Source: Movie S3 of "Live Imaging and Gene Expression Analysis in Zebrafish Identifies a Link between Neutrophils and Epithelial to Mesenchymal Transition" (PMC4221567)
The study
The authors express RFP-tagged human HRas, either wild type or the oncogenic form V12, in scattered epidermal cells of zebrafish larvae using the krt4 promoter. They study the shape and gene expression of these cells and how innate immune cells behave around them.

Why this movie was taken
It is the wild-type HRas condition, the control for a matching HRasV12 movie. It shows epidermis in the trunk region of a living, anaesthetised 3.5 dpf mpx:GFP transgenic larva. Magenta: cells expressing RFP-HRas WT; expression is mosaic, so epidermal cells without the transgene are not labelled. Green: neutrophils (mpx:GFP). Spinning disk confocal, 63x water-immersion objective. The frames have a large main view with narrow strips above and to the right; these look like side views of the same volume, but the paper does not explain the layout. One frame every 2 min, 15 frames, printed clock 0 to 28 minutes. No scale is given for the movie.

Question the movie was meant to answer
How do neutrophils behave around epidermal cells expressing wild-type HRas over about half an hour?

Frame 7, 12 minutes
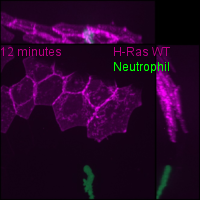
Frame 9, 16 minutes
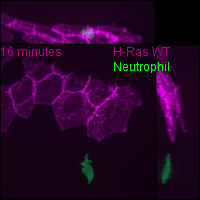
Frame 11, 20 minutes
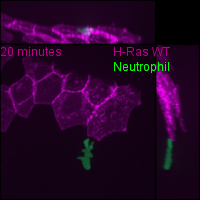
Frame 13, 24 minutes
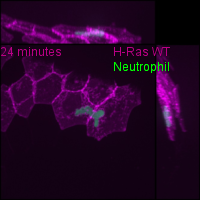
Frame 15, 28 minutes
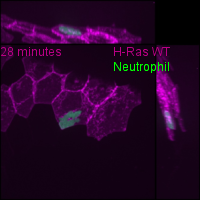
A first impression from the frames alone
The neutrophil fills a keratinocyte corner with straight edges matching that cell's border. Seen: at 28 min the normally ragged neutrophil has a blunt, straight-sided front coinciding with the keratinocyte's outline, after net movement fell sharply from 26 min. Inference: it may be trapped in a pocket under or over this one cell, with the cell's attachment to unlabelled neighbours forming the wall. Alternatively, it may adhere preferentially to the HRas-WT face. It crossed a similar outer border freely at the first keratinocyte, so border permeability may differ between cells or sites. Only the last frame shows the match.

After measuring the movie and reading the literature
Neutrophil outline matches a skin cell's corner
In the last frame of a half-hour movie, one crawling white blood cell lies exactly along two sides of a skin cell's corner without spilling over, but it crossed the free edge of the neighbouring cell twice, and the movie ends before showing whether it was held.

What is missing comes first. The movie ends on the frame in question, no original depth slices are available, and no other movie shows a neutrophil on flat wild-type HRas cells. Whether this keratinocyte held the neutrophil is therefore untested.

What is seen: a single neutrophil in unwounded larval skin enters the first labelled keratinocyte's area at 4-8 min, backs out, returns at 20-22 min, crosses to a neighbour by 26 min, and at 28 min lies in that neighbour's outer corner. In that frame none of its 243 pixels fall outside the labelled cells, and 19 of 72 rim pixels follow the free border round both sides of the corner; the next best frame has 8. Only 6 of those are within one pixel, and the left flank has a gap of 2-3 pixels. Rigid shapes dropped at random near the corner match this well in 17 of 12,949 touching placements. That makes the match unlikely under a simple chance model, but the frame was chosen because it matched, and a living cell changes shape.

Several results go against a wall. Equal or longer straight edges occur elsewhere: 6 of the other 14 frames have a longer straight run than frame 15, so "normally ragged, now straight" fails. Of three encounters with a free labelled border, two ended in crossing, with 85 to 200 pixels of the cell still outside. The junction between labelled cells was crossed too. Slowing rests on one step, and smaller steps happened at 8 and 14 min. The green edge is scarcely sharper at the border.

Side views show the neutrophil about two pixels from the cell's outer sheet, both ending at the same row. They mix several cells, so layer, contact and enclosure are inference.

I put a front caught on arrival at 45% and brief moulding by the cell's perimeter at 40%. Attraction to HRas-WT is weak: the neutrophil withdrew from the first labelled cell.

V12 cells in Movie S4 are rounded and crowded, so neutrophils curving over them are no repeat. The paper plots the path to this corner in Fig. 3A but does not discuss the fit; Figs 2 and 4-6 do not show it. The nearest opened work has Langerhans cells steering round keratinocytes and neutrophils contacting Ras cells in larval skin. What remains new is one frame of one cell, a lead for longer recordings and no more.

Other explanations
1) Brief moulding by the cell's perimeter, about 40%: the neutrophil fills the thin space beside this keratinocyte and its front is limited where the cell joins unlabelled neighbours. FOR: match, zero spill, rarity under random placement; it tilts parallel to the cell's domed outline between 26 and 28 min. AGAINST: 2 of 3 free borders and the internal junction were crossed; straightness is not special; one frame only. 2) Preferential adhesion or attraction to HRas-WT cells, about 8%. FOR: on labelled cells from 24 to 28 min. AGAINST: withdrew from the first labelled cell with a 30 px step; the paper finds few neutrophils per WT cell (Fig. 3C); no neutral-label control. 3) Inside the keratinocyte or a deep membrane pocket, about 5%. FOR: fully within its outline in 14 and 15. AGAINST: entered within 2 min from astride the junction; no enclosing membrane resolved; side views are projections mixing cells. 4) Display or imaging artefact, about 2%. AGAINST: no drift, clipping or masking found.

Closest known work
Nearest opened for the process: PMC12516128 (passages): Langerhans cells in adult zebrafish migrate through packed keratinocytes and navigate round cellular obstacles. Same: epidermal cells shape an immune cell's route. Differs: cell type, age, wound setting. Nearest for the setting: PMC3001901 (passages): neutrophils move in larval trunk skin and closely contact V12 Ras cells; no border fit to a normal keratinocyte in the passages read. PMC4221567 (source, opened): same cell and track, no border analysis. PMC8120001 (passages): scores neutrophil contacts with wounds and goblet cells, not outlines against keratinocyte borders. PMC9038224 (abstract only): rapid neutrophil shape change in interstitial spaces. Left as new: one frame of one neutrophil's outline following one WT keratinocyte's corner; no tested mechanism.

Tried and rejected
Unusual straightness: rejected, as 6 of 14 other frames have a longer straight run. Slowing as support: rejected. Sharper green edge at the border as proof of a wall: 36 against 31 elsewhere, too small. Threshold, drift, clipping, duplicate frames, leak: do not explain the match. S4 match score, up to 39 px on merged many-cell masks mostly outside the clone: not comparable. Outer side, layer, and enclosure: cannot be resolved from the projections. Corrected from my first version: moulding lowered from 55% to 40% and observation from confirmed to partly confirmed.

